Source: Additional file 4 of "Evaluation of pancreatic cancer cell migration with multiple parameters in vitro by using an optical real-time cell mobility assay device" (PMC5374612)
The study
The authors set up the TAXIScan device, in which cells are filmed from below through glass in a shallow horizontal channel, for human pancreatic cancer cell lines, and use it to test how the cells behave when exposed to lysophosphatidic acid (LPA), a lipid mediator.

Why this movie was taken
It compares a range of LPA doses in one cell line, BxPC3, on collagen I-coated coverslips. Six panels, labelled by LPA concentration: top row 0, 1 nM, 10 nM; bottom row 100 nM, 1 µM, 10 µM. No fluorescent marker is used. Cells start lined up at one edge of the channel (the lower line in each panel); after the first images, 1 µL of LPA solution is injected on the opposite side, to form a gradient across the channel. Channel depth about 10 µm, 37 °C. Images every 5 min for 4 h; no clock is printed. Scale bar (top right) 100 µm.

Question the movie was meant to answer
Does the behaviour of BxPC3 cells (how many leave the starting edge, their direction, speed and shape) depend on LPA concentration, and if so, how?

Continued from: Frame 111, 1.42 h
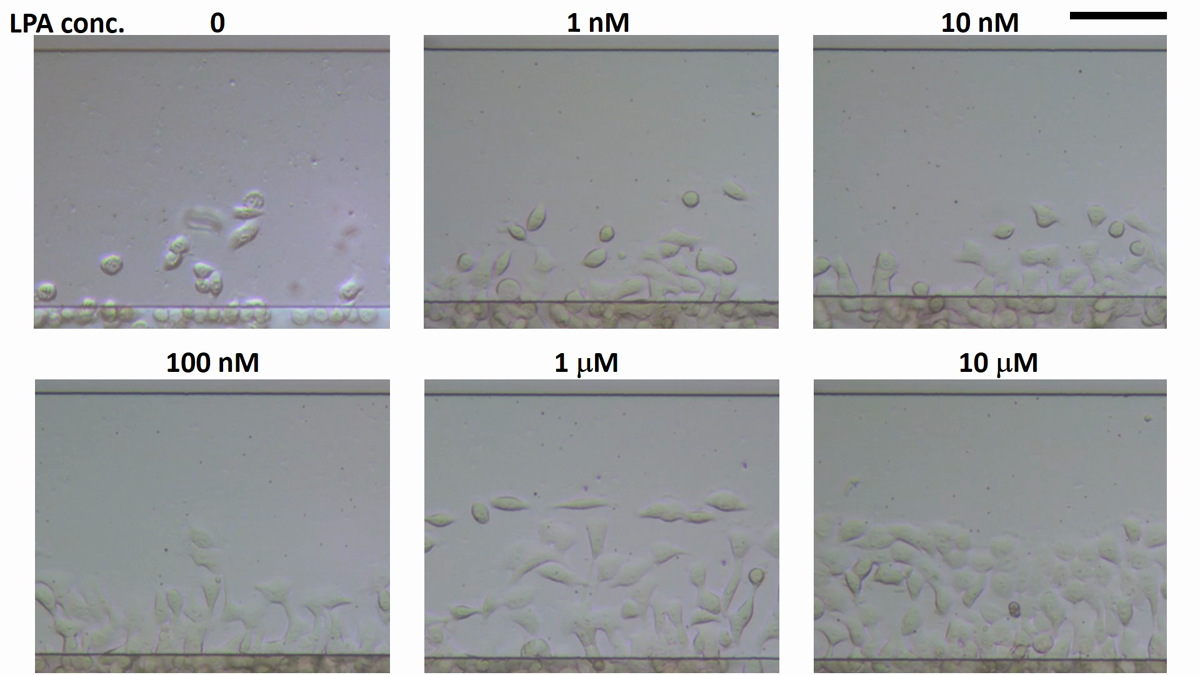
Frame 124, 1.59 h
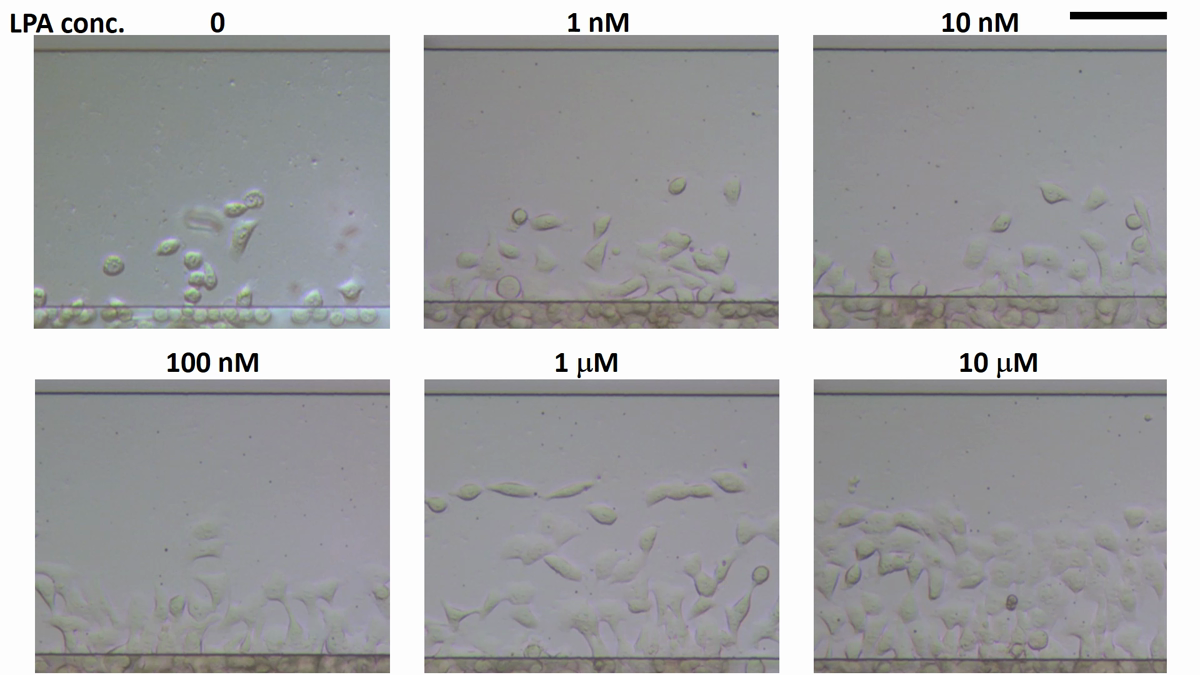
BxPC3 cells without LPA again spend their motility on each other. The leading group gains almost no ground, while behind it a two-cell pair swings against the neighbouring clump; one partner leaves as a spindle and the other stays with the clump. This exchange suggests that cell–cell adhesions form and break within about 10 minutes. New cells also emerge at the edge, so lack of net advance is not lack of recruitment.

At 1 µM, nearly the whole front row moves out about 15–20 µm, partly end to end in chains, and one leader rounds up and elongates again without falling behind. A follower shortens from a long spindle and gains roughly 25 µm, perhaps by rear retraction. Such coordination over open collagen fits a shared outward cue, though contacts could also align the row. The 10 µM band gains only about 10–12 µm.

The foremost 10 nM cells, which had stalled, now gain about 15–25 µm, whereas 1 nM and 100 nM leaders gain less. Lower-dose cells therefore seem to advance in bursts, and speed still does not follow dose.

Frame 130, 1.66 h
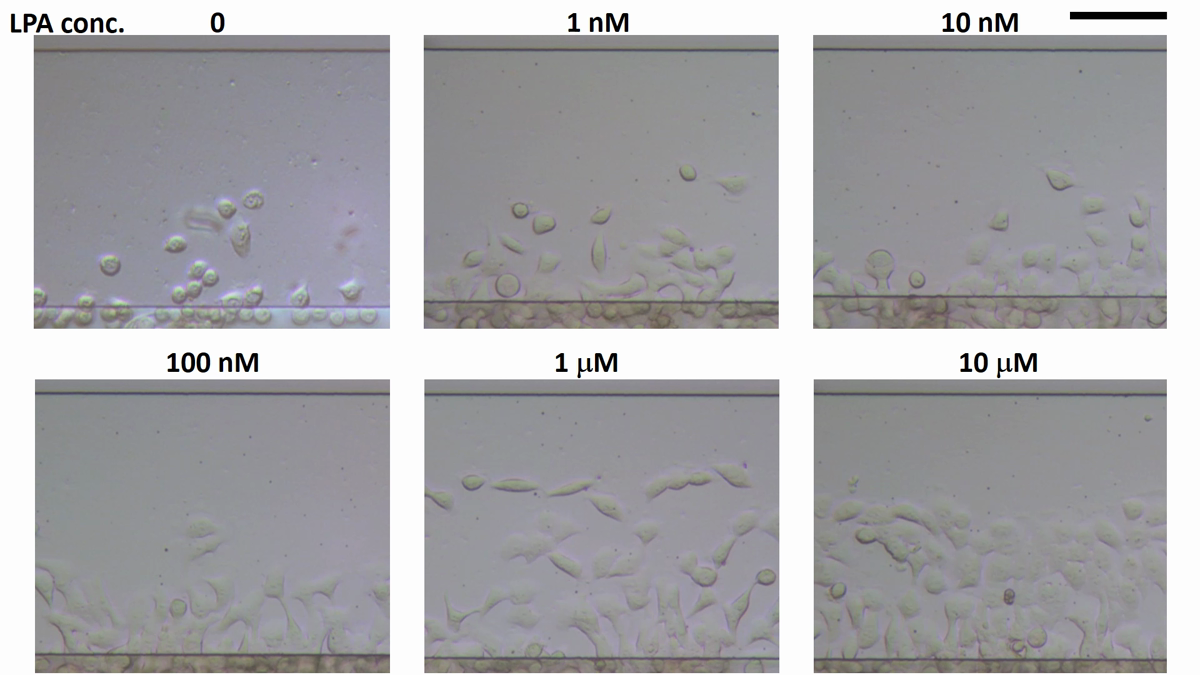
BxPC3 cells at every dose keep crawling through cycles of attachment and release, with only a modest outward step. Without LPA, the leading pair holds its distance from the edge but separates by roughly 10 µm. The cells behind draw into a compact clump that slips toward the edge, with the spindle joined to it now rounded. Cell–cell adhesion and cortical contraction probably win here over grip on collagen, while new cells still emerge.

At 1 µM, the front row gains only about 3–10 µm, one member rounding while its neighbours remain spindles. The 10 µM band gains about 5–8 µm, and several cells behind its front pull into a tight chain. At 1 and 10 nM, single leaders advance about 15 µm, whereas 100 nM leaders gain little. High LPA therefore still favours shared advance over top speed.

Near the 10 nM edge, one cell becomes a large, smooth ball on a stalk. Mitotic rounding, swelling or contraction against an anchored rear could explain it; no division is visible.

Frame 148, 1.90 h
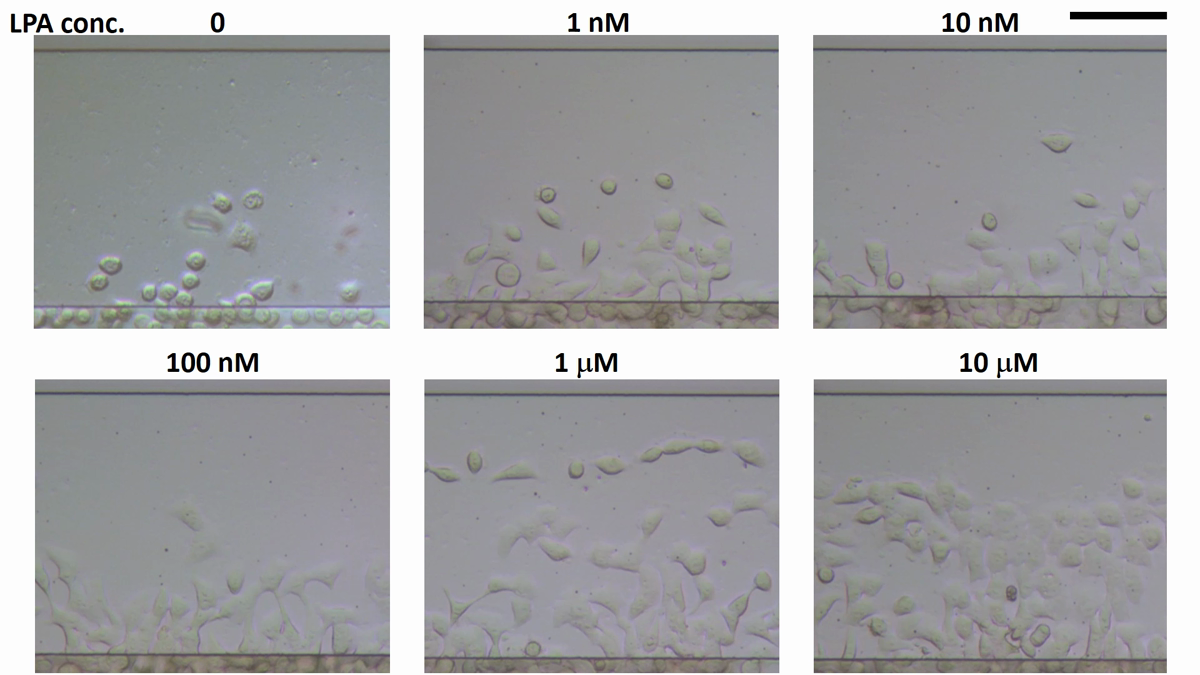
BxPC3 cells without LPA keep moving but turn their effort inward. A round cell beyond the old clump falls back about 15–20 µm, the clump settles onto the edge, and a newly emerged cell joins another as a pair, perhaps because cell–cell adhesion outcompetes weak, short-lived fronts. The outermost two barely move; one is the granular cell that its neighbours drew outward, now parted from them and fixed, so its stillness says more about that cell than about missing LPA.

At 1 µM, the front row gains mostly 12–30 µm, and one lagging cell rounds up, then advances about 40 µm into line. Such catching up, well ahead of most followers, favours a shared outward bias over pushing. The 10 µM band gains about 20 µm as its tight chain loosens into separate cells. Near that edge, a smooth ball about 20 µm across elongates and shows paired transverse bands, probably anaphase, so at least one cell is dividing while the rest migrate.

Lower doses remain uneven: a lone 10 nM leader gains nearly 40 µm, 100 nM cells advance modestly, and at 1 nM the farthest two retreat while others catch up. The ball near the 10 nM edge elongates, rounds and elongates again without dividing, so transient contraction or swelling is likelier than mitosis.

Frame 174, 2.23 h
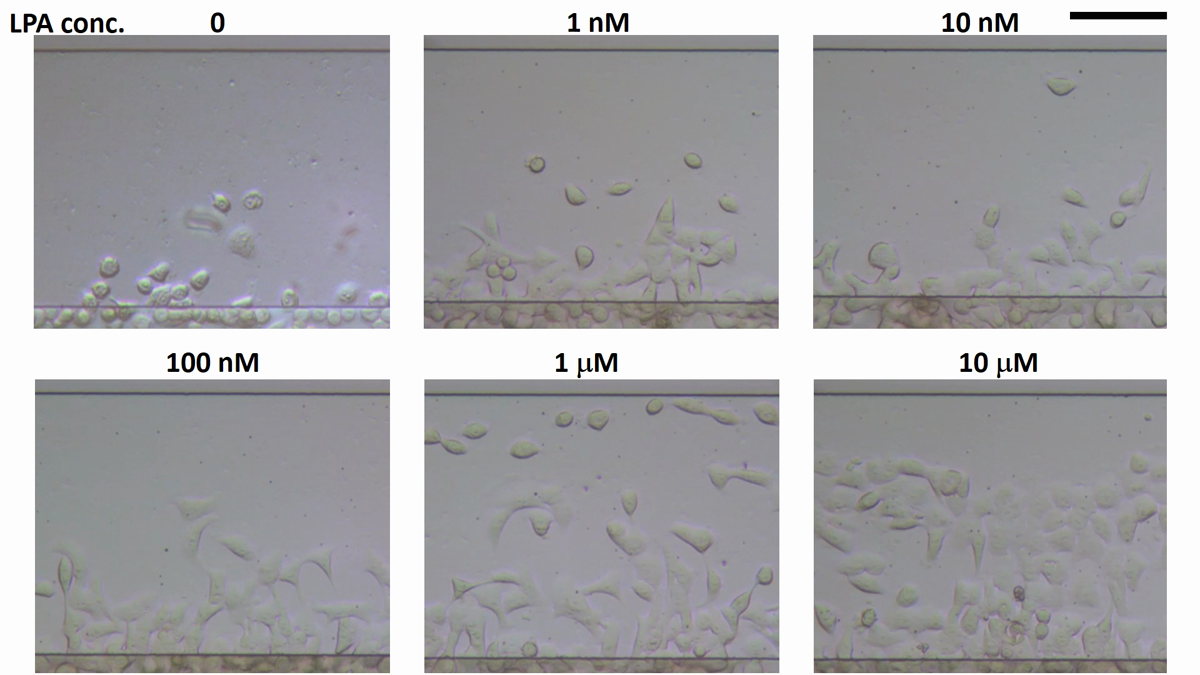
BxPC3 cells at 1 µM have almost crossed the gap: most of the front row gains about 25–50 µm, and its leading members come within roughly 15–30 µm of the far edge. Their chain breaks into rounded and spindle cells without losing ground, so outward bias probably does not depend on those contacts. The 10 µM band gains only about 15–25 µm. Yet one lone 10 nM cell, with a broad front, travels nearly 60 µm (about 3 µm/min), again separating individual speed from dose and recruitment.

Two cells divide near the edge. At 10 µM, the elongated mitotic cell becomes two equal round daughters by 1.99 h. At 1 nM, a ball about 23 µm across gives way between 1.99 and 2.06 h to three round cells of about 13–14 µm whose combined area matches it, most likely a tripolar division; in other epithelial cancer cells, such divisions arise from extra centrosomes (PMC5748979).

Without LPA, new cells emerge as another falls back. The outermost three stay within about 5 µm of where they were, one of them flattening, and they include the granular cell that seemed immobile from the start. They may be arrested or damaged; weak fronts or neighbour adhesion alone no longer explain them well.

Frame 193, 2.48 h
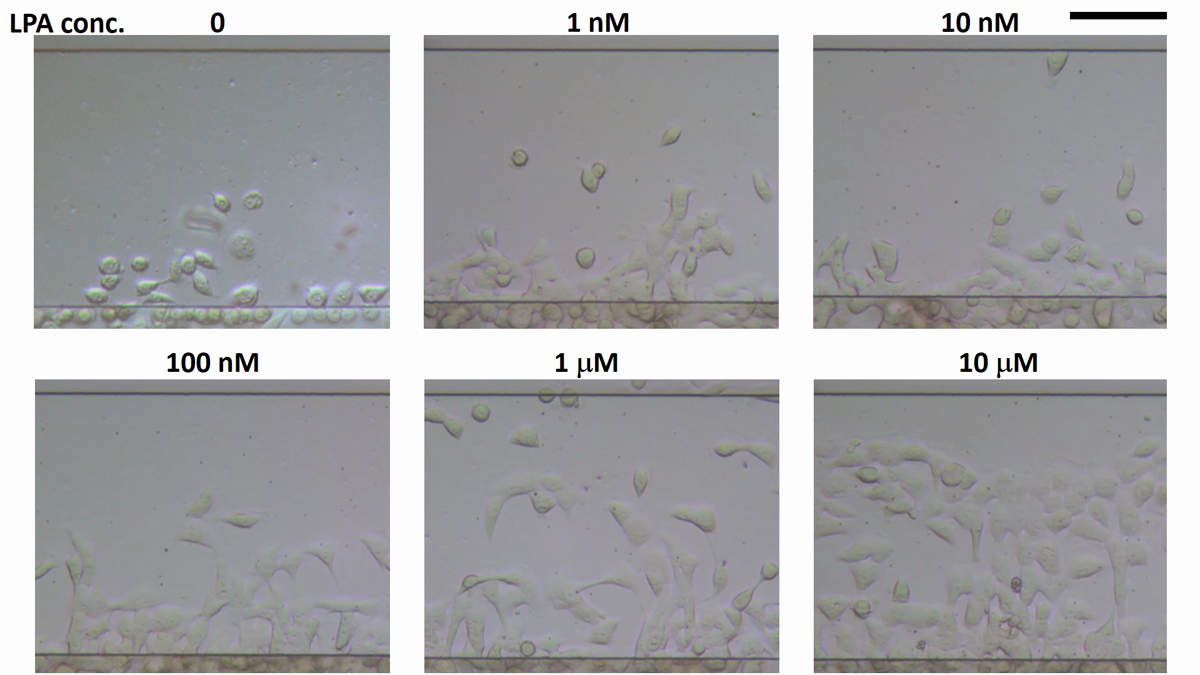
BxPC3 cells at 1 µM now complete the crossing. Several front-row cells reach or pass the far boundary, so counts inside the gap will underestimate the response from here. Followers separated by open collagen gain about 15–25 µm, which again favours a shared outward bias over crowding. The 10 µM band stays fuller but gains only about 8–15 µm. Its cells may slow through neighbour adhesion, or saturated LPA receptors may read the gradient poorly.

Lower doses still yield capable individuals: the lone 10 nM leader gains about 24 µm and touches the far edge, and one 100 nM spindle gains nearly 30 µm. At 1 nM, two cells that had travelled separately meet, and the smaller round one presses into the flank of the larger, while others travel obliquely outward. The three daughters of the 1 nM division flatten in turn, one still rounded, so they are re-attaching to collagen.

Without LPA, edge cells elongate, form thin tethers and continue to emerge, but the outermost three remain fixed. Active neighbours make generally poor conditions an unlikely cause, so local damage or arrest fits better.

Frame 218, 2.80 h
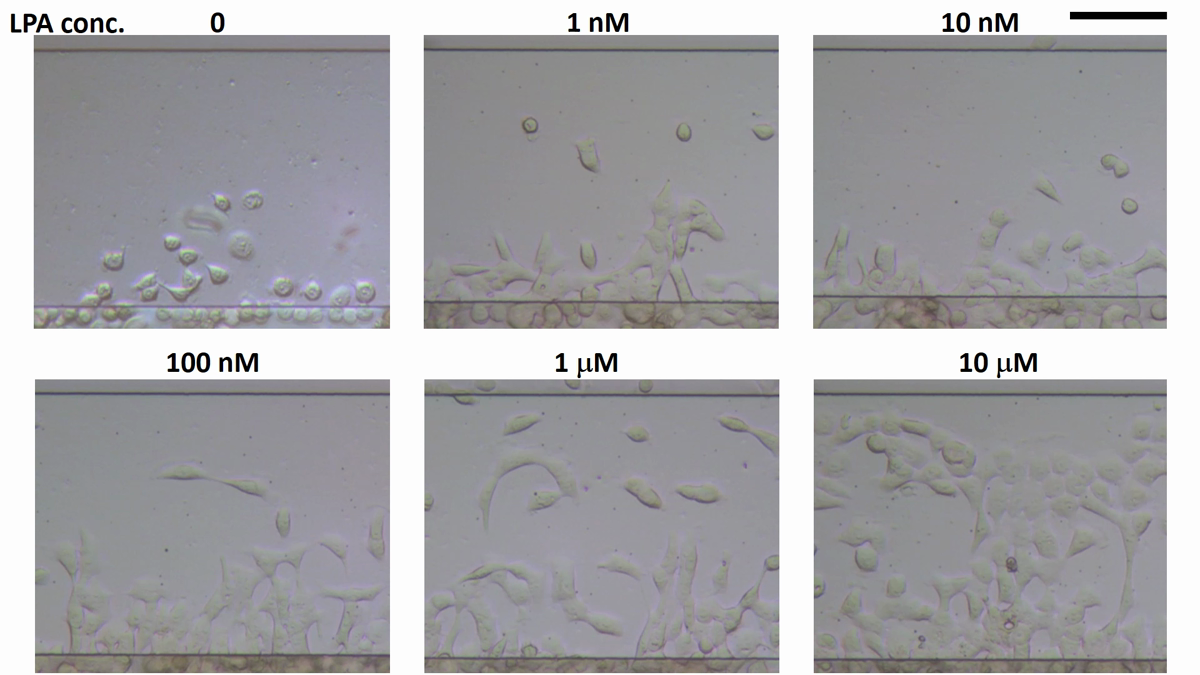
BxPC3 cells exposed to LPA now stretch as their fronts advance faster than their rears release. At 10 µM, the band gains roughly 15–25 µm, so the slowing I noted was temporary and saturated receptors are not needed to explain it. Open collagen appears behind part of it, while one follower is drawn into a Y shape with a very long tail, suggesting protrusion against a rear still held by integrins. At 1 µM, an arched cell or chain likewise bows outward from a fixed tail, while free neighbours gain about 25–50 µm and others cross.

Lower doses still supply fast individuals: one 1 nM cell gains nearly 55 µm, two 100 nM cells advance joined end to end, and the 10 nM leader crosses. Behind it, two 10 nM cells in contact since about 2 h fold into a two-lobed shape. At 1 nM, the two cells that met now share one outline whose area, about 600 µm², is close to the sum of the two apart. They may overlap, have fused, or one may have entered the other; in mammary epithelial cells, LPA promotes such cell-in-cell invasion (PMC4091095).

Without LPA, cells swap partners and move largely sideways; the outermost three stay fixed. LPA still tracks best with outward bias and recruitment.

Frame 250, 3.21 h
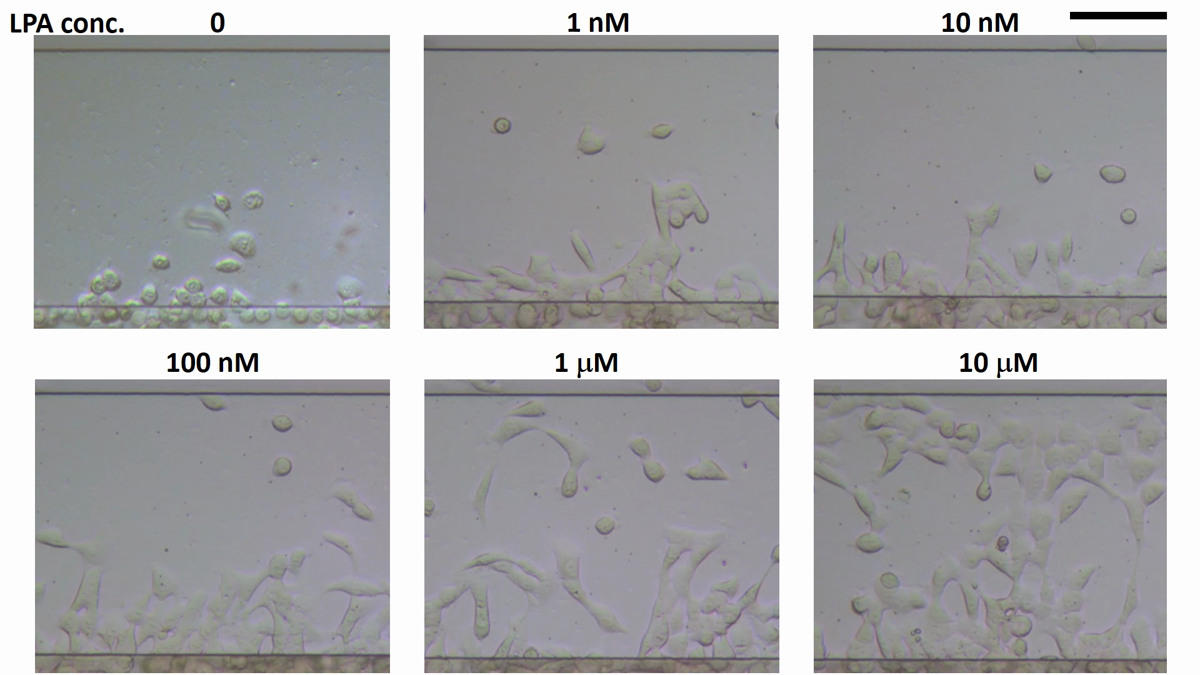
BxPC3 cells at 100 nM now supply the fastest migrants. The end-to-end pair advances about 65–70 µm and the cell behind it about 55 µm, between 2 and 3 µm/min. One reaches the far edge, and the pair separates and shortens. This argues against any requirement for neighbour contact and shows that an intermediate dose can drive sustained crossing, though later and in fewer cells.

At 1 µM, the arch moves outward and leaves a thin spindle behind, so it was probably a chain whose link parted. A follower gains about 40 µm. The 10 µM band nears the far edge as a flatter sheet, its long-tailed member or chain still stretched. At 1 nM, the round leaders drift mostly sideways, while the merged pair gains about 15 µm within one outline, so it moves as a unit. The two-lobed 10 nM pair also draws into one oval, larger than its round neighbour; overlap, fusion or one cell inside the other would each look like this.

Without LPA, most mobile cells fall back into rounded clumps at the edge, although one releases its tail and gains roughly 10 µm. Of the three fixed cells, one becomes more angular, so it may still be alive but poorly motile.

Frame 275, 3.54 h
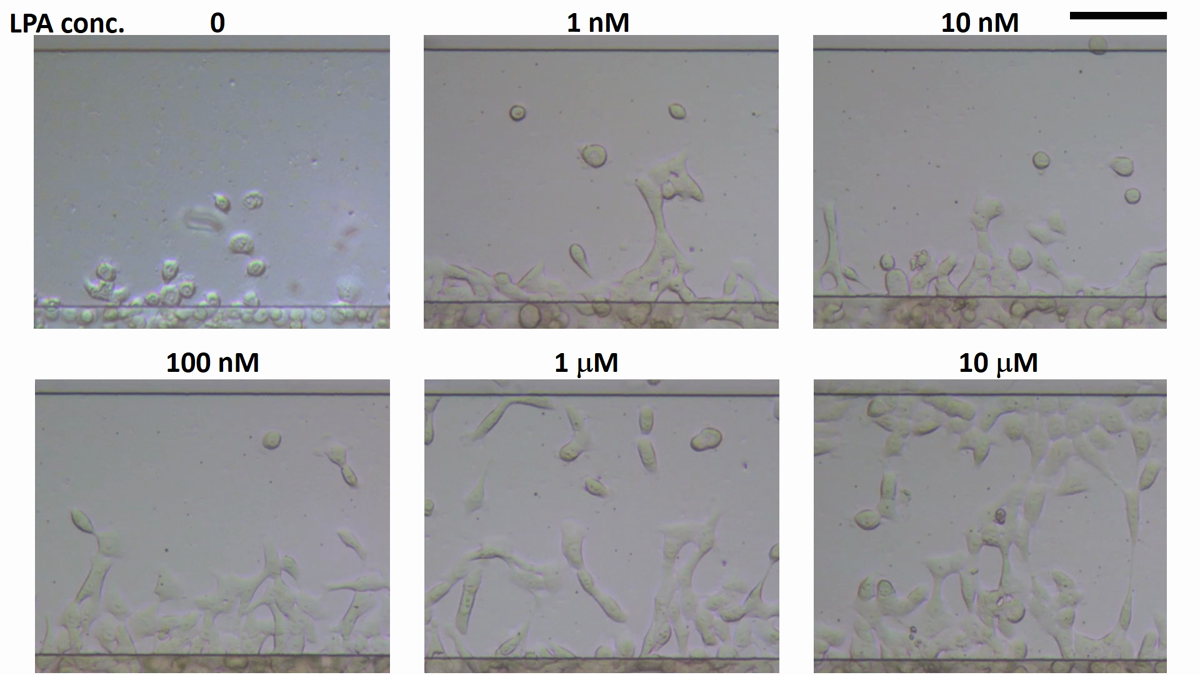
BxPC3 cells exposed to LPA continue outward even with few neighbours. At 1 µM, four cells ahead of the followers, two of them still touching, gain about 15–40 µm, some rounding up on the way, while the arch's front reaches the far boundary. The thin spindle it left behind flattens and stays, so losing its neighbours may have removed a pull, or its own front may have collapsed. At 10 µM, the front packs against the far edge as collagen clears behind it. The long tail now looks like two cell bodies joined by a strand, favouring a stretched chain over one cell.

At 100 nM, both leading cells cross and the next gains about 25 µm. The 10 nM leaders gain 10–20 µm. Two 1 nM leaders gain about 12–22 µm while the merged pair falls back about 15 µm, so the earlier sideways drift was temporary.

Without LPA, a spindle rounds up, briefly touches a fixed cell, then leaves sideways. It can still protrude and detach, so what it most clearly lacks is sustained outward direction.

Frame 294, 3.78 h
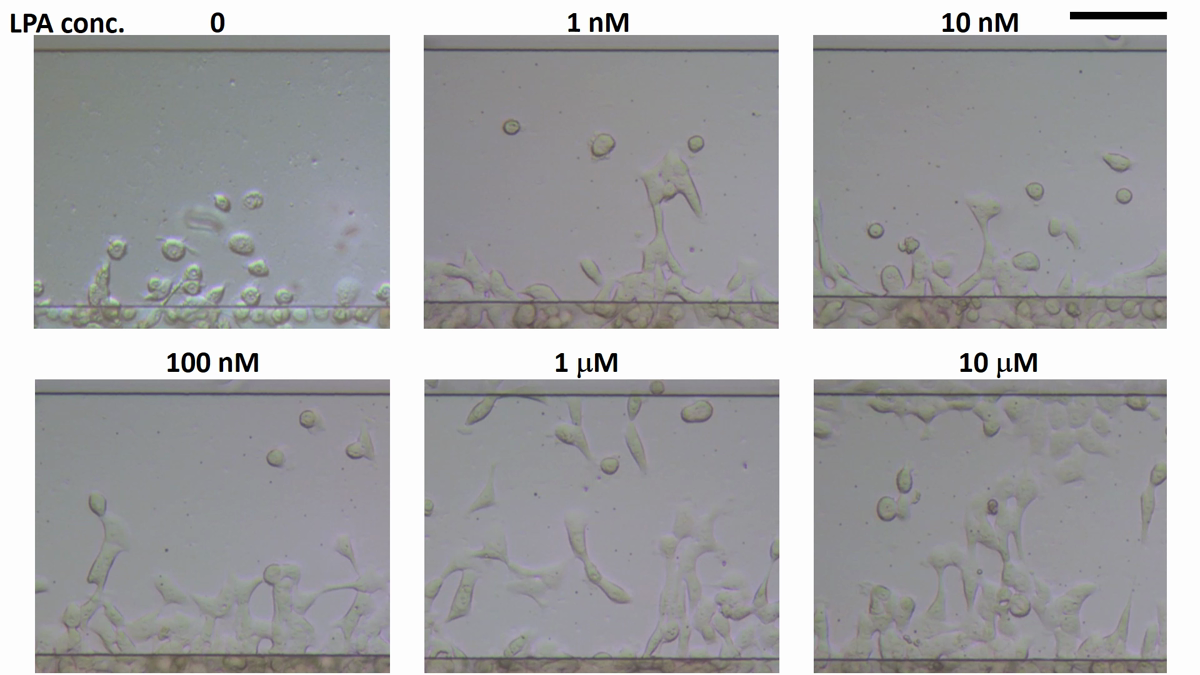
BxPC3 cells at low LPA doses now split between turning back and pressing on. At 1 nM, two of the three leaders retreat about 15 and 35 µm while the merged pair gains about 12 µm, and one 10 nM leader falls back about 30 µm while its neighbours hold. At 100 nM, a cell beyond the far boundary re-enters the gap and another retreats nearly 20 µm, yet a touching pair and a chain rooted near the edge each gain about 20 µm. Motility is intact, so the outward cue may be weakening: diffusion could flatten the gradient, and other pancreatic cancer cells break LPA down (PMC6863394). Since neighbours in one channel move in opposite directions, random turning fits at least as well.

At 1 µM, several separate cells still gain about 15–30 µm, and the arch breaks up without its front falling back. At 10 µM, the front stays at the far edge while the long strand disappears, leaving a separate spindle near the start, which supports a stretched chain.

Without LPA, edge cells separate from their clumps and advance about 20–30 µm, with new cells emerging behind. A short outward burst therefore needs no LPA; the three fixed cells still do not move. Sustained crossing, not outward movement itself, is what distinguishes high LPA.

